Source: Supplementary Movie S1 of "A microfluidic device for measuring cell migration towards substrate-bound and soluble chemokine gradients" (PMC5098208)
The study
The authors build a PDMS microfluidic chamber in which cells can be exposed to surface-bound and soluble chemokine gradients, and test it with mouse bone-marrow-derived dendritic cells matured with LPS.

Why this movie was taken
It compares cells on three chamber floors, all coated with fibronectin. Left panel ("no Chemokine"): fibronectin only. Middle ("CCL21 patch"): biotinylated, truncated CCL21 (24-98) bound evenly. Right ("CCL21 gradient"): the same CCL21 bound as an exponential gradient; the black wedge at the right edge marks it, its wide end (bottom) presumably the higher concentration. CCL21 was placed by UV-laser patterning of biotin-4-fluorescein followed by streptavidin-Cy3. The movie is greyscale transmitted light (probably phase contrast), with no fluorescence shown, so the CCL21 itself is not visible. The printed clock runs from 0 to 6000 s over 301 frames, about 20 s apart. Scale bars 50 µm.

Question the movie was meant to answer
Do the shape, attachment and movement of dendritic cells differ between the three surfaces, and if so how?

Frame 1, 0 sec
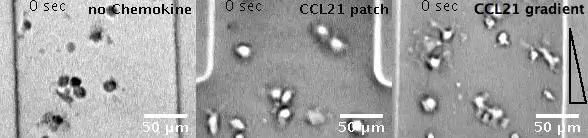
These are mouse dendritic cells matured with LPS, a signal that makes them raise the chemokine receptor CCR7 and prepares them to travel to lymph nodes. There, CCL21 is normally held on tissue surfaces. In other work on mature dendritic cells, CCR7 steers through Gi proteins, while Gi and G13 together feed RhoA to reshape actin and set migration speed (PMC7174648); CCL21 also restores adhesion through the integrin LFA-1 (PMC4063950), though whether fibronectin-binding integrins respond alike is a guess here. Truncated CCL21 lacks the basic tail that helps bind tissue sugars (PMC9866948), so biotin and streptavidin anchor it to the floor. All three floors carry fibronectin, an integrin ligand, so the comparison asks what bound CCL21 adds: an even patch could promote attachment and random movement (haptokinesis), whereas a gradient could also bias direction (haptotaxis).

At the start, the cells on fibronectin alone are mostly compact and round, about 13 µm across, several in a loose cluster, but a lower group already has an irregular, spread outline, so some have engaged fibronectin. Patch cells are also mainly compact, a few of them oval or with thin processes. Some gradient cells already have irregular outlines and thin processes. The darker cells on plain fibronectin may reflect focus, so brightness cannot rank adhesion. A single frame cannot yet show migration or direction.

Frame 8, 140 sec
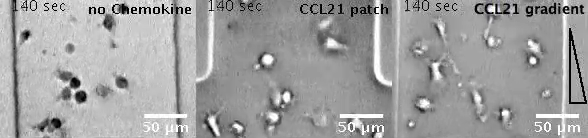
The cells are already motile on all three floors, so movement itself does not require bound CCL21. On fibronectin alone, one cell throws up pointed processes at about 20 s, then travels roughly 20 µm in the direction they pointed, and a neighbour glides about 14 µm while staying round. Beside it a very faint cell, probably flattened, comes into view from about 60 s and drifts past. The clustered cells barely shift. The compact shapes therefore do not mean immobility: some of these cells probably move amoeboid-fashion, with weak adhesion, while others spread.

On the patch, a nearly round cell covers about 30 µm (roughly 14 µm/min), fastest before 100 s, then slows, while others flatten or become wedge-shaped.

Gradient cells change shape most: one elongates and draws out a strand several tens of micrometres long, another keeps a thin process behind or beside its body, and grouped cells separate. This suggests firm local attachments resisting the pull of contraction, possibly strengthened by CCR7-activated integrins. Their paths diverge, with no shared move toward the presumed high-CCL21 end.

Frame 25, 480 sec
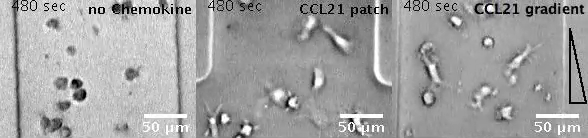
The dendritic cells keep cycling between gripping, pulling free and moving, but speed does not yet separate the surfaces. On fibronectin alone, the cell that was already faint keeps a thin, crescent-edged body and travels nearly 50 µm, so if faintness reflects flattening, a spread cell can crawl here as far as a compact one. Two cluster members stay in contact and almost still, while another spreads and begins to leave.

On the patch, the round cell resumes moving and covers about 60 µm (roughly 11 µm/min), passing its neighbours with a drawn-out rear and ending half-moon-shaped after freeing itself. A broad actin-driven front with myosin-driven rear release would explain this. Two cells nearby stretch but mostly hold their place.

On the gradient, the long strand is gone by 200 s and its cell rounds up, so such attachments are reversible. Another cell spreads broadly until about 320 s, then narrows into a spindle between 340 and 440 s, while others become compact. Movement still shows no shared bias toward the presumed high-CCL21 end, so haptotaxis is not evident.

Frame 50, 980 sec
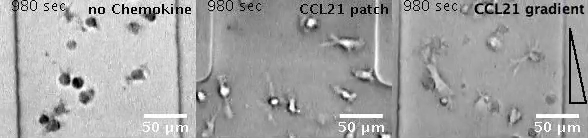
Shape now separates the floors more clearly than speed does. Most dendritic cells on fibronectin alone still return to compact, rounded bodies. One thin, arch-edged cell there stays faint from about 560 to 900 s, then thickens into a compact body by 960 s, so fibronectin alone probably supports flattening for over five minutes. A former cluster member joins the lower group by about 640 s.

On the patch, the half-moon cell elongates, comes close to a stretched neighbour around 720 s, turns away and covers about 55 µm, slower than before (roughly 6–7 µm/min). That neighbour reorients and sprouts branched processes while barely advancing.

On the gradient, a cell group near the left wall draws out to about 70 µm (overlap may exaggerate this). Another cell goes from spindle to broad triangle to several radiating processes, almost in place. Probably several actin-driven protrusions grip at once, balancing contraction. CCR7-activated integrins could explain this, but a round gradient cell also stays put, so CCL21 does not make every cell spread. Still no shared movement toward the presumed high-CCL21 end.

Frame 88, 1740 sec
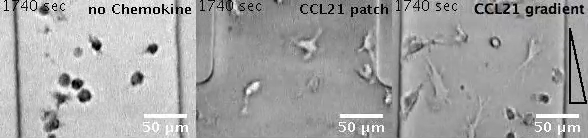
The dendritic cells show that gripping the floor firmly and travelling fast are different things. On fibronectin alone, one cell crosses about 60 µm between 1360 and 1740 s (roughly 10 µm/min). It pinches into two lobes, then leads with short processes while a small knob trails. This suggests actin-driven protrusion and rear contraction on brief attachments. Another repeatedly extends and retracts processes almost in place, and three clustered cells hardly move.

The patch holds both extremes. A compact cell runs about 57 µm between 1400 and 1600 s (roughly 17 µm/min), while an upper cell, until then mostly compact, sends out arms from about 1600 s and by 1740 s radiates several of them in place. The stretched cell shifts only about 25 µm toward the wall, and another flattens into a faint, irregular shape.

On the gradient, the long cell near the left wall reaches about 70 µm near 1620 s, now distinct from its neighbours. It then broadens, barely moving: probably several strong attachments resist contraction. The radiating cell becomes a spindle, yet one round cell stays put throughout. There is still no shared move toward the presumed high-CCL21 end.

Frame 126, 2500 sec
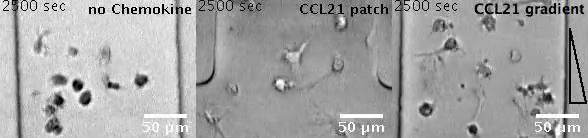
The dendritic cells now blur the shape difference between floors, because both spreading and compaction prove reversible. On fibronectin alone, one cell becomes faint, probably flattened, and stays so for several hundred seconds while gliding about 55 µm (roughly 4 µm/min). Another travels about 50 µm net with turns, repeatedly pinching into two lobes. A third, near the left wall, sends out branching processes from about 2320 s, while two clustered cells stay round and nearly still.

On the patch, the formerly faint cell advances and by 2500 s trails a thin strand about 60 µm long: probably a rear attachment that contraction has not released. Another cell reaching its far end may exaggerate the length. The many-armed upper cell keeps its processes and barely advances.

On the gradient, the long cell near the left wall fades by about 2000 s and the lower one becomes compact, but an upper cell regrows a process and by 2500 s trails about 45 µm of it toward the wall. The long-still round cell fades and shifts. Compact cells bunch near the right wall, but others remain throughout, so haptotaxis is still not evident.

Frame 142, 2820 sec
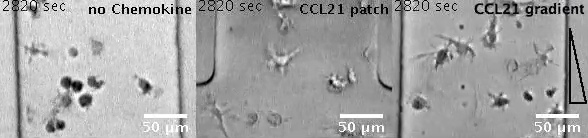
The dendritic cells are forming and keeping long processes on all three floors, so the shape difference is one of degree. On fibronectin alone, the two-lobed cell repolarises and crawls to the dark cluster, where another cell also moves into contact. The cell near the left wall keeps branched processes throughout and shifts little, and one cluster cell fades after 2660 s, probably flattening, so even quiet cells can engage this floor.

On the patch, the strand's two ends separate by 2660 s. The remnant stays with the right-hand cell, then disappears, probably by myosin-driven retraction, while the other cell rounds up and moves away. The strand was thus probably the right-hand cell's process. The many-armed cell re-extends its arms almost in place.

On the gradient, cells near the left wall extend multiple processes. One cell travels about 40 µm toward the presumed high-CCL21 end and another leaves that way, but the right-wall group disperses and a spiky cell apparently heads the opposite way. Shared haptotaxis is still not evident.

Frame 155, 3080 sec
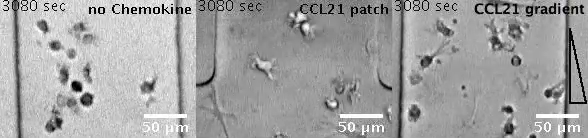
The dendritic cells now show most clearly that gripping is a phase that retraction can end, with or without CCL21. On fibronectin alone, the branched cell spans about 35 µm by 2900 s, then draws its processes in toward one end by 2960–3000 s. Its body shifts about 20 µm in all, only about 10 µm of it after compacting. Integrin contacts with fibronectin thus probably suffice for processes lasting around ten minutes. A long-quiet cluster cell elongates and separates from its dark neighbour.

On the patch, the many-armed cell finally draws in most arms, becomes compact and shifts about 20 µm, probably because myosin contraction overcomes its attachments. The cell near the left wall instead keeps very long, thin branches.

On the gradient, one long-armed cell rounds up by 2900 s while its neighbour moves off, still trailing strands of about 30 µm. A lower cell apparently moves roughly 30 µm toward the presumed high-CCL21 end, but the upper cells do not follow, so shared haptotaxis remains unproven.

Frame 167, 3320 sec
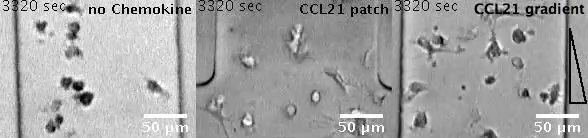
The dendritic cells keep switching between travelling compactly and gripping with processes, on all three floors. On fibronectin alone, one elongated cell contracts by 3200 s and moves about 25 µm with a faint tail trailing, until it meets a round cell. Another covers a similar distance into contact with its neighbour, and the cluster cell that had stretched away rounds up and rejoins its dark neighbour. These meetings may be chance collisions or weak adhesion between cells.

On the patch, the formerly many-armed cell loses its remaining processes and stays compact, so its release lasts. A round cell travels about 45 µm (roughly 11 µm/min) while a neighbour stretches into a spindle: even CCL21 permits both states, probably depending on how firmly integrins hold against contraction.

On the gradient, the central upper cell extends several processes almost in place. A compact lower cell travels about 40 µm net away from the presumed high-CCL21 end, further weakening the case for shared haptotaxis.

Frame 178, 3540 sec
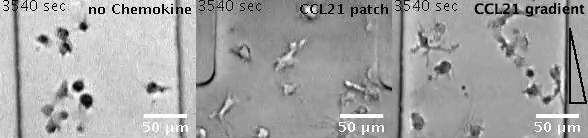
The dendritic cells show that spreading need not stop travel: firm grip seems to depend on how attachments are distributed, not just how flat a cell is. On fibronectin alone, the cluster cell that had rejoined its dark neighbour sprouts processes by 3360 s, then pales into a wedge, while two round neighbours barely shift. That rounding was therefore brief, and quiescence here differs cell by cell. An upper cell spreads and rounds up again within about 80 s.

On the patch, a faint, broad cell glides about 35 µm before compacting at 3540 s, probably on a wide, actin-driven front. A round cell flattens at about 3360 s, rounds up again by 3460 s and still covers about 40 µm (roughly 11 µm/min) without pausing. The branched cell near the left wall narrows into a spindle and hardly advances.

On the gradient, the upper left cell keeps long arms in place as a compact neighbour separates. Central cells string out toward the presumed high-CCL21 end, but one compact cell first moves the opposite way to join them, so shared haptotaxis remains unproven.

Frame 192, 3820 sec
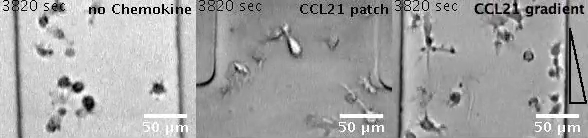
The dendritic cells pass quickly from contact to separation, and the gradient gives its clearest evidence yet against a common direction. There, a compact cell travels steadily about 65 µm toward the presumed high-CCL21 end (roughly 14 µm/min), sprouting processes late, while a lower cell elongates and moves about 40 µm the opposite way. The string of central cells noted at 3540 s breaks up, so it was not a lasting stream. The upper left cell stays anchored by long arms throughout.

On fibronectin alone, a pale round cell separates from a joined pair by 3640 s. The pair stretches into a narrow neck, then parts by 3780 s, one cell trailing a small knob: probably contraction and traction overcoming a weak cell–cell attachment. The wedge-shaped cluster cell rounds up again beside its dark neighbour.

On the patch, an incoming round cell slows on meeting the central spindle, which has compacted, and becomes teardrop-shaped. Another cell travels about 45 µm, ending faint, so CCL21 again permits both states.

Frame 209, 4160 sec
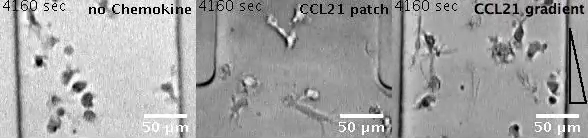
The dendritic cells keep switching between extension and contraction, and individual cells on every floor still go through both. On fibronectin alone, one cell pulls out in opposite directions to nearly 40 µm by 3940 s, with a small knob tethered at one end, then collapses to a compact body about 13 µm across by 4100 s. Probably both ends gripped until myosin contraction freed them. A pale round neighbour hardly moves, while a cluster cell sprouts horn-like processes in place.

On the patch, a small cell rounds up and travels about 65 µm net, slowing after 4000 s as it nears a faint, flat cell that has stretched to about 65 µm. That flat cell's broad front barely advances, so strong attachment probably balances traction here.

On the gradient, an upper cell spreads into a ruffled shape about 30 µm wide, probably by actin-driven protrusion in several directions. One lower cell moves about 40 µm with a component toward the presumed high-CCL21 end, but another crosses sideways, so shared haptotaxis remains unproven.

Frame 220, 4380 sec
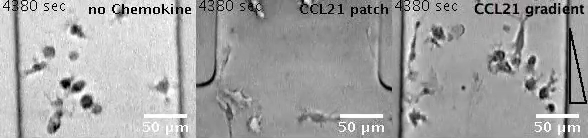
The dendritic cells again turn firm grip into release, and contact does not stop a travelling cell. On fibronectin alone, an upper cell covers about 50 µm net (roughly 15 µm/min), as fast as the gradient cell at 3820 s, so this speed does not require CCL21. It touches a pale cell, which stretches and then rounds up as they part. A compact cell near the wall throws out three arms, spanning about 35 µm by 4240 s, then becomes a spindle almost in place: probably competing protrusions, with one axis eventually dominating.

On the patch, the small cell stays visible as it slips past the flat cell's end by 4300 s, then covers about 40 µm in 80 s (nearly 30 µm/min), the fastest burst so far. It travels compactly, so probably few attachments were holding it. The flat cell shortens to about 50 µm but stays put.

On the gradient, the long-anchored upper left cell draws in its arms, probably by myosin contraction. Another holds a forked process opposite its body for about 180 s. Right-hand cells line up loosely, but mainly by reshaping, so haptotaxis remains unproven.

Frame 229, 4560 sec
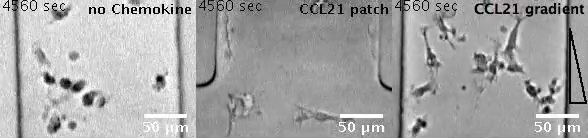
The dendritic cells on plain fibronectin repeat the grip-and-release cycle, so those steps do not require bound CCL21. The spindle cell near the left wall becomes triangular at 4440 s, rounds up by 4480 s with a knob behind it, and moves about 20 µm to the dark pair: probably myosin contraction overcoming its attachments. A cell near the opposite wall radiates several arms through 4520 s, then compacts by 4560 s. The formerly round upper neighbour pales and elongates, probably flattening, while a small round cell stays inert.

On the patch, the flat cell forks at one end and stretches again to about 70 µm, so its shortening at 4380 s was temporary; its body still barely advances.

On the gradient, an elongated cell by the left wall gathers its body and moves inward, keeping a process of about 35 µm. Central cells bunch around a long neighbour while right-hand cells join nearer the presumed high-CCL21 end. The loose line thus splits into two groups, only one of them nearer that end, which neither shows nor excludes haptotaxis.

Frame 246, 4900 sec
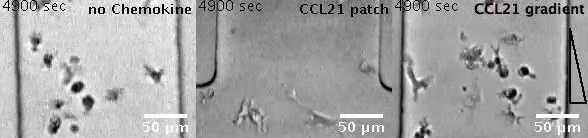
The dendritic cells on plain fibronectin now go through contact, spreading and separation together, which shows that even the dark pair was only a temporary partnership. The newly arrived cell stretches at 4620 s, touches a process sent out by the nearer member of the pair, then rounds up and travels about 25 µm away by 4900 s. That member pales and elongates, probably flattening as actin-driven protrusions grip the fibronectin, while its partner stays compact. The upper cell, pale since about 4460 s, contracts into a dark body with a trailing knob by 4820 s, so its flattening lasted some five minutes; a small round cell remains inert.

On the patch, the flat cell draws out a thin process toward the open floor while its body stays anchored, and the branched cell mass near the left wall divides and re-extends arms with little net travel.

On the gradient, the long upper cell shortens and an upper left cell apparently moves sideways into the central group. The right-hand group disperses, some cells moving inward across the presumed gradient, so shared haptotaxis is still not evident.

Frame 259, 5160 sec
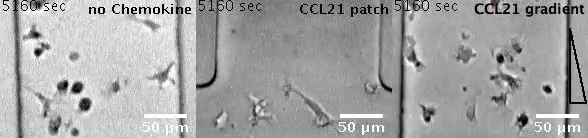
The dendritic cells keep reusing the same grip-and-release cycle on all three floors, with lasting anchorage again clearest on the patch. On fibronectin alone, the pale cell beside the dark ones compacts by about 5000 s and shifts only about 10 µm to line up with them by 5040 s: it mostly reshapes in place. Meanwhile a lower cell pales and draws out to about 40 µm, and another near the opposite wall radiates arms again, probably gripping fibronectin through integrins.

On the patch, the flat cell's thin process thickens as its body realigns along it, giving a spindle nearly 70 µm long. Protrusion has probably set a new axis, but the far end still holds.

On the gradient, the ruffled upper cell contracts around 5040–5080 s, then spreads again. Clustered central cells regroup around an arched, stretched cell, though contacts blur identities. One dark cell moves about 30 µm toward the presumed high-CCL21 end, while a lower-left cell moves about 20 µm away from it: still no shared haptotaxis.

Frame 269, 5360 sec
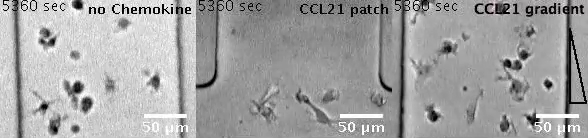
The dendritic cells shift mostly toward release over this interval, and on the patch even the long-anchored cell begins to yield. On fibronectin alone, an upper spindle shortens by 5300 s and moves about 30 µm as a compact body, while the cell that radiated arms near the opposite wall shortens them. The exception is a cell beside the dark pair, which pales and by 5360 s stretches into a thin rod about 30 µm long along them. Two cells near the left wall come into contact: one rounds up, while the other repeatedly reshapes its lobes, probably through protrusion and local contraction. A small round cell remains inert.

On the patch, the spindle shortens from about 70 to 50 µm as its far end gives way and thickens, probably because myosin contraction overcomes part of that attachment; the opposite end holds. The branched cells reshape with little travel.

On the gradient, one cell moves steadily about 28 µm toward the presumed high-CCL21 end, but the ruffled cell compacts, briefly spreads and shifts about 20 µm sideways, and a round cell stays put. Shared haptotaxis is still not evident.

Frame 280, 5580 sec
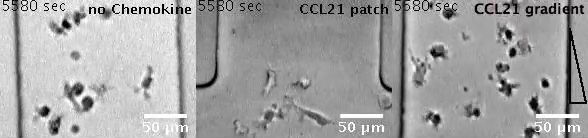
The dendritic cells now show how short the grip-and-release cycle can be. On fibronectin alone, the pale cell on the open side of the dark pair compacts by 5480 s, slides about 15 µm toward them, then pales and sends out processes again by 5580 s, while the rod-shaped cell on their other side stays stretched. The wall cell with radiating arms also compacts, then stretches to nearly 40 µm, while the left-hand radiating cell withdraws its arms. An upper group shifts about 20 µm, its dark member leading; the small round cell stays inert.

On the patch, the anchored spindle sprouts processes at its yielding end and lengthens to about 60 µm, so the release at 5360 s was partial; renewed protrusion probably restored grip. The branched mass splits, one cell moving off about 25 µm. A right-hand cell covers about 40 µm, nearly all after 5480 s (over 20 µm/min), so fast travel and anchorage coexist.

On the gradient, a stretched cell draws in its long process by about 5500 s, and the ruffled cell contracts, probably through myosin. A right-hand cell moves about 20 µm away from the presumed high-CCL21 end, so shared haptotaxis is still not evident.

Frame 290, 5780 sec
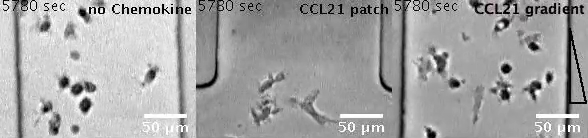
The dendritic cells keep forming and breaking contacts, and on plain fibronectin the balance tips toward compaction. The pale cell beside the dark pair withdraws its processes and slides about 10 µm into contact by about 5760 s, the rod-shaped cell on their other side gathers into a compact body, and the stretched wall cell shortens, probably through myosin contraction. In the upper group, a pale cell stays flattened while its dark partner pulls away after 5680 s, so neighbours do not share one state. The small round cell remains inert.

On the patch, the anchored spindle meets other cells around 5640–5680 s, then parts from them with a forked end. Its opposite end still holds, probably leaving two protrusions competing for grip.

On the gradient, a spiky body resolves from about 5660 s into a pale spindle about 45 µm long and a dark cell that leaves, about 35 µm away and mostly from the presumed high-CCL21 end; overlap probably hid two cells. A right-hand cell also moves away, while a lower-left cell moves about 20 µm toward that end, so shared haptotaxis is still not evident.

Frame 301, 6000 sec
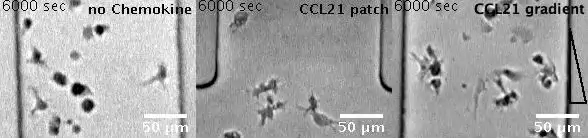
The dendritic cells end the movie still alternating between grip and release. On fibronectin alone, an upper cell travels about 35 µm as a compact body, then throws out three processes by 6000 s. The wall cell pales and stretches, probably flattening on integrin contacts, while a cell beside the dark pair spreads and compacts again within about 180 s. The small round cell never responds, so it may not be a healthy dendritic cell.

On the patch, a cell leaves the branched mass, rounds up and moves about 30 µm after 5860 s. A small dark body beside the anchored spindle's free end moves up against it between 5840 and 5920 s, so the two-lobed outline is probably two overlapping cells; the spindle itself still holds.

On the gradient, a dark cell leaves a flat, pale neighbour and moves about 30 µm toward the presumed high-CCL21 end by 5880 s, but right-hand cells then regroup toward the opposite end.

Overall, bound CCL21 appears to favour irregular, branched attachment, though it is required for neither spreading nor fast travel; shared haptotaxis is not evident. One field per surface cannot exclude a weak bias.

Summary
LPS-matured dendritic cells move by repeating a cycle: the front protrudes, attachments grip the floor, and the rear is pulled free. In other work, CCR7 signals through Gi, G13 and RhoA to reshape actin (PMC7174648) and CCL21 activates the integrin LFA-1 (PMC4063950); none of these molecules is visible here. By 140 s cells moved on all three floors. On fibronectin alone they were mostly compact and often clustered, yet they spread, stretched and released too: one kept branched processes from about 2320 to 2940 s, another stretched to nearly 40 µm by 3940 s and collapsed by 4100 s. On the patch, fast compact cells coexisted with anchored ones: a many-armed cell formed by about 1700 s and held until about 3080 s, a roughly 60 µm strand seen at 2500 s was lost by 2820 s, and a long flat cell stayed largely anchored from about 4160 s. On the gradient, cells repeatedly extended long arms, bunched and dispersed. Processes were present on every floor at 6000 s.

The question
Partly. Shape differs in degree: irregular outlines made up about 14% of cell outlines on fibronectin, but about 30% on both CCL21 floors. The branched fibronectin cells (2320–2940, 4440 and 5160 s) show that CCL21 is not required. Typical two-minute speed was also somewhat higher on CCL21 (about 3 against 2 µm/min over all cells), though the ranges overlap. The fastest bursts were on the patch (nearly 30 µm/min at 4300–4380 s, over 20 at 5480–5580 s), while over 200 s or more good runs reached about 15 µm/min on fibronectin and gradient. Net drift toward the presumed high-CCL21 end was at most about 0.4 µm/min and hardly distinguishable from zero; in the same paper's soluble CCL19 movie, cells drift toward the source at about 1.5 µm/min. Haptotaxis is therefore not evident here, though a weak bias remains possible. With one field per floor, differing and drifting focus, frequent contacts and no direct adhesion measurement, the differences remain provisional.

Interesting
First, fast and anchored cells share the evenly coated patch. They may differ in CCR7 level, maturation or integrin activity. I am confident of the coexistence, but not of its cause. Sort cells by CCR7, track them, and image adhesions by TIRF, with and without integrin blockade.

Second, some dendritic cells on fibronectin stay together for long periods, yet cluster members spread, separate and rejoin (3080–3540 s). This could reflect weak cell–cell adhesion or merely shared immobility; my confidence is low to moderate, because identities are uncertain. Vary density, compare contact durations with simulated random encounters, and block candidate adhesion molecules.

Third, long thin processes on CCL21 can hold and then vanish while the body moves on (2500–2820 s). They may be unreleased rear attachments that brake migration. Their reversibility is fairly sure; the mechanism is a guess, and overlapping cells may exaggerate length. Label membrane and actin, then inhibit myosin II or ROCK: slower retraction would support contraction-driven release.

